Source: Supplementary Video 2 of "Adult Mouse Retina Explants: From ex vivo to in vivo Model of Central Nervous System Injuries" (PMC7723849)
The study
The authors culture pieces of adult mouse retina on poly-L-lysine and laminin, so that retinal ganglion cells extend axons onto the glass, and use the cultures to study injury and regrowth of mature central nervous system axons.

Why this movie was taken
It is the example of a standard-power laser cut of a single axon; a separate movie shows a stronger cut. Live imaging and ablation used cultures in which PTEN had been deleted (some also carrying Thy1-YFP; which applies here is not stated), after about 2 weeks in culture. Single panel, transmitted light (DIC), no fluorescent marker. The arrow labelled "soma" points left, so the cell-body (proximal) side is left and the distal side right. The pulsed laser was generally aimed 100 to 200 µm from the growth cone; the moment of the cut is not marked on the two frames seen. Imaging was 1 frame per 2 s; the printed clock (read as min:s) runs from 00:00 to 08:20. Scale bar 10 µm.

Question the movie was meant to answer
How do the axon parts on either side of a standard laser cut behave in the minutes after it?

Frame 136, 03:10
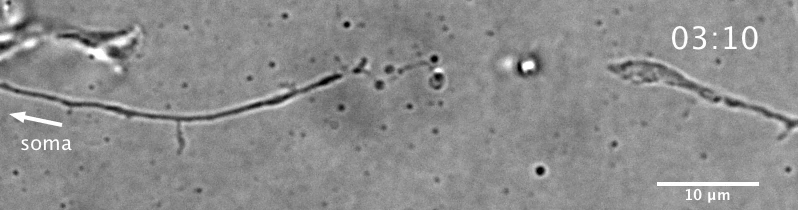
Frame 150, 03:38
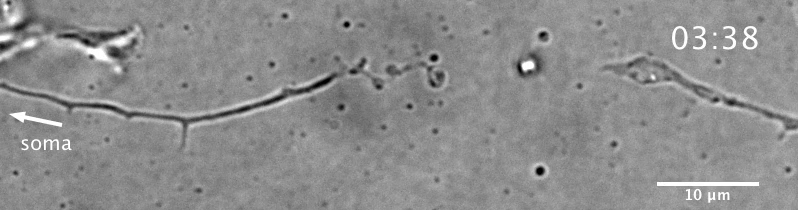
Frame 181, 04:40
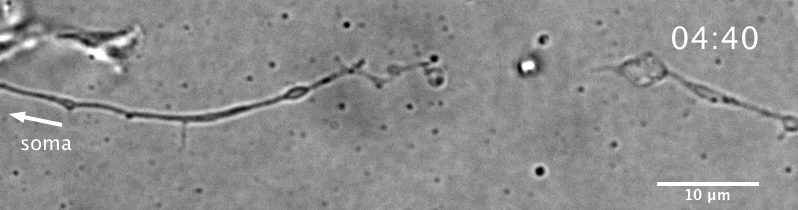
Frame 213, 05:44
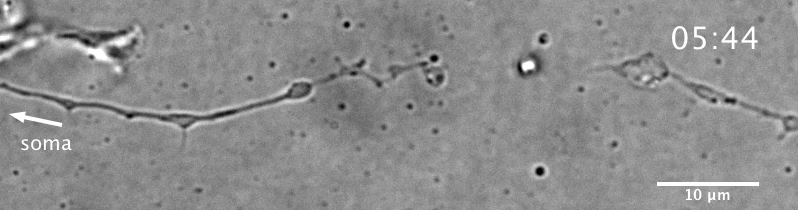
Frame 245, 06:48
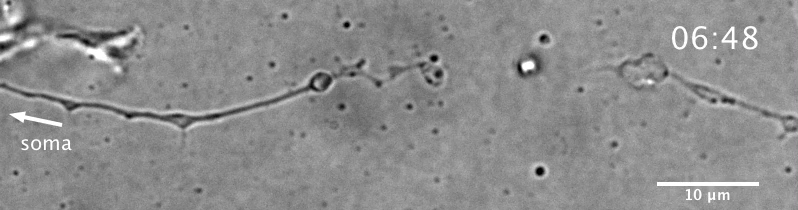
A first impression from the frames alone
The recoiled distal stump seems to reach back to a fixed spot that its swelling touched before the cut, and to re-anchor there. A small dense spot sits on the upper distal rim of the swelling through the in-focus baseline (frames 41-102). After the cut the stump relaxes into a spindle, and at frames 136-150 a spot lies just outside the axon within about 0.2 µm of that position, while nearby debris on the glass shows no frame shift. At frame 155 a straight dark strand runs from the swelling's gap-side end to the spot, and by frame 162 the swelling has a sharp corner there, which stays to the end. The notes explain the later shape as passive rounding by membrane tension. An angular body with a corner on a pre-existing point fits membrane re-spreading onto an old adhesion or its footprint left on laminin. That would be a fast, local re-anchoring of an axon piece cut off from its soma. The spot could instead be a debris fleck that pins the membrane by chance.

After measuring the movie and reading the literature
Cut axon end regains a spot it lost
In one filmed axon, the piece cut off from its cell body pulled away from a tiny spot fixed to the glass, then within about 45 to 55 seconds its swollen end bulged back, met the same spot and kept a corner there for over four minutes, though the spot may be only a speck of dirt.

This is one event on one distal stump, and the test that would decide its meaning, an adhesion label, cannot be run on a transmitted-light movie.

When the laser severed this retinal axon, the distal piece recoiled, collapsed into a spindle, then swelled again. The first reader noticed a small dark spot on the swelling's upper rim that seemed to be left behind and then regained. The pixels bear this out. Before the cut the spot is fixed to within 0.4 px. In the first frame after the cut it is already visible alone on the glass, and it stays there while the axon lies less than about a micrometre away behind a bright gap. The edge then advances 1.2 µm in half a minute, straightens, and meets the spot some 45-55 s after the cut. The spot's apparent position and darkness then return to their pre-cut values. A different particle is therefore unlikely, although the spot is hidden for a minute before the cut. A corner 0.4-0.6 µm proud of the fitted outline, partly the spot itself, lasts to the end.

What the spot is remains open. It loses contrast with defocus just as ordinary specks on clear glass do (0.61 against 0.59, n = 8). It could be dirt, or something left by the axon. Nor is the advance a thin process reaching out: a broad part of the rim bulges together and sharpens only near the spot. Further counts weaken a selective return. The swelling later meets a second speck that it had not touched before and is locally distorted there, though not lastingly. At least three fainter specks exposed at or beside the old axon edge are never regained. In the strong-cut movie neither of two distal bulbs does this. The simplest account is that the stump refilled close to its old place and was held by the same fixed speck (about 68%). Re-adhesion to a former attachment (about 16%) or an unseen tether (about 10%) remains possible; the greater persistence of this corner is the best evidence for them.

The passages read in the paper say only that the distal part degenerates. Its Figure 4A shows the distal body round and pale at one hour. The nearest known result is that adhesion patches arrest retracting cut axons (PMC7815929); dividing cells also re-occupy their footprint (PMC7614879). What is left as new is a single, unrepeated instance of a severed piece regaining a lost point. Labelled adhesions or interference reflection in new cuts would settle it.

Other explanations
(1) Re-adhesion to an old axonal adhesion or footprint: about 16%. For: same place, edge there within about 45-55 s, held to the end, more lasting than at the untouched speck. Against: no marker; the spot behaves like other glass specks; other specks exposed along the old edge were not regained; 0 of 2 bulbs in Video 3. The needed test (labelled adhesions, many cuts) cannot be run here.
(2) A hidden membrane tether pulled the rim back: about 10%. For: would give exact return and a straight edge. Against: no tether, and no peak in the rim beneath the spot at frames 136-146; DIC could miss a very thin fibre.
(3) A different particle, deposited by the cut: about 5%. For: the cut scatters debris and the spot is hidden in frames 104-131. New specks appeared at 0-0.03 per µm² in four clear boxes, so a chance landing within 0.2 µm is about 0-0.4%. Against: present at frame 132; late position and darkness match pre-cut.
(4) Drift, focus or splice artefact: about 1%. Registration is stable; refocus steps fall at frames 103-104 and 132-136, before contact.

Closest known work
Nearest: PMC7815929 (opened; only the abstract passage was returned): axons cut with an AFM tip; retraction is temporarily arrested by NCAM adhesion patches of about 0.5-1 µm. Same: point-like attachments shaping a cut axon's recoil. Differs: arrest and release during retraction. Left as new: a distal piece losing and then regaining one fixed point.
PMC7614879 (opened): daughter cells respread along retraction fibres and re-occupy the mother's footprint. Same: an edge returning to old attachment points. Differs: whole dividing cells, retraction fibres.
PMC5779230 (opened): laser axotomy of cortical axons; passages seen concern retraction bulbs and regeneration of the soma-connected part.
PMC10165398 (cell rounding on partial loss of adhesion; abstract only), not opened.
Nine searches found no report of a severed distal axon returning to a pre-cut contact point; they cover only titles and abstracts of open papers.

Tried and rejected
Automatic upper-rim tracing by gradient failed once the rim paled after frame 149; the line kymograph was used instead. Free Gaussian fits of the spot were unstable under the membrane; replaced by a quadratic minimum on averaged frames. Registration above the swelling was contaminated by the axon and clock, and the bright-cell region shifted about 0.35 px, probably through focus. Lower-rim ellipse residuals often lack a detectable edge after frame 245, so the second-speck control is weak. Marks at x 519-538 on the old axon path are laser debris and were not counted as lost contacts. A filopodium was rejected, because a broad stretch of rim rises together. My earlier debris density (0.01 per µm²) was of standing specks; a check gives newly landed ones.

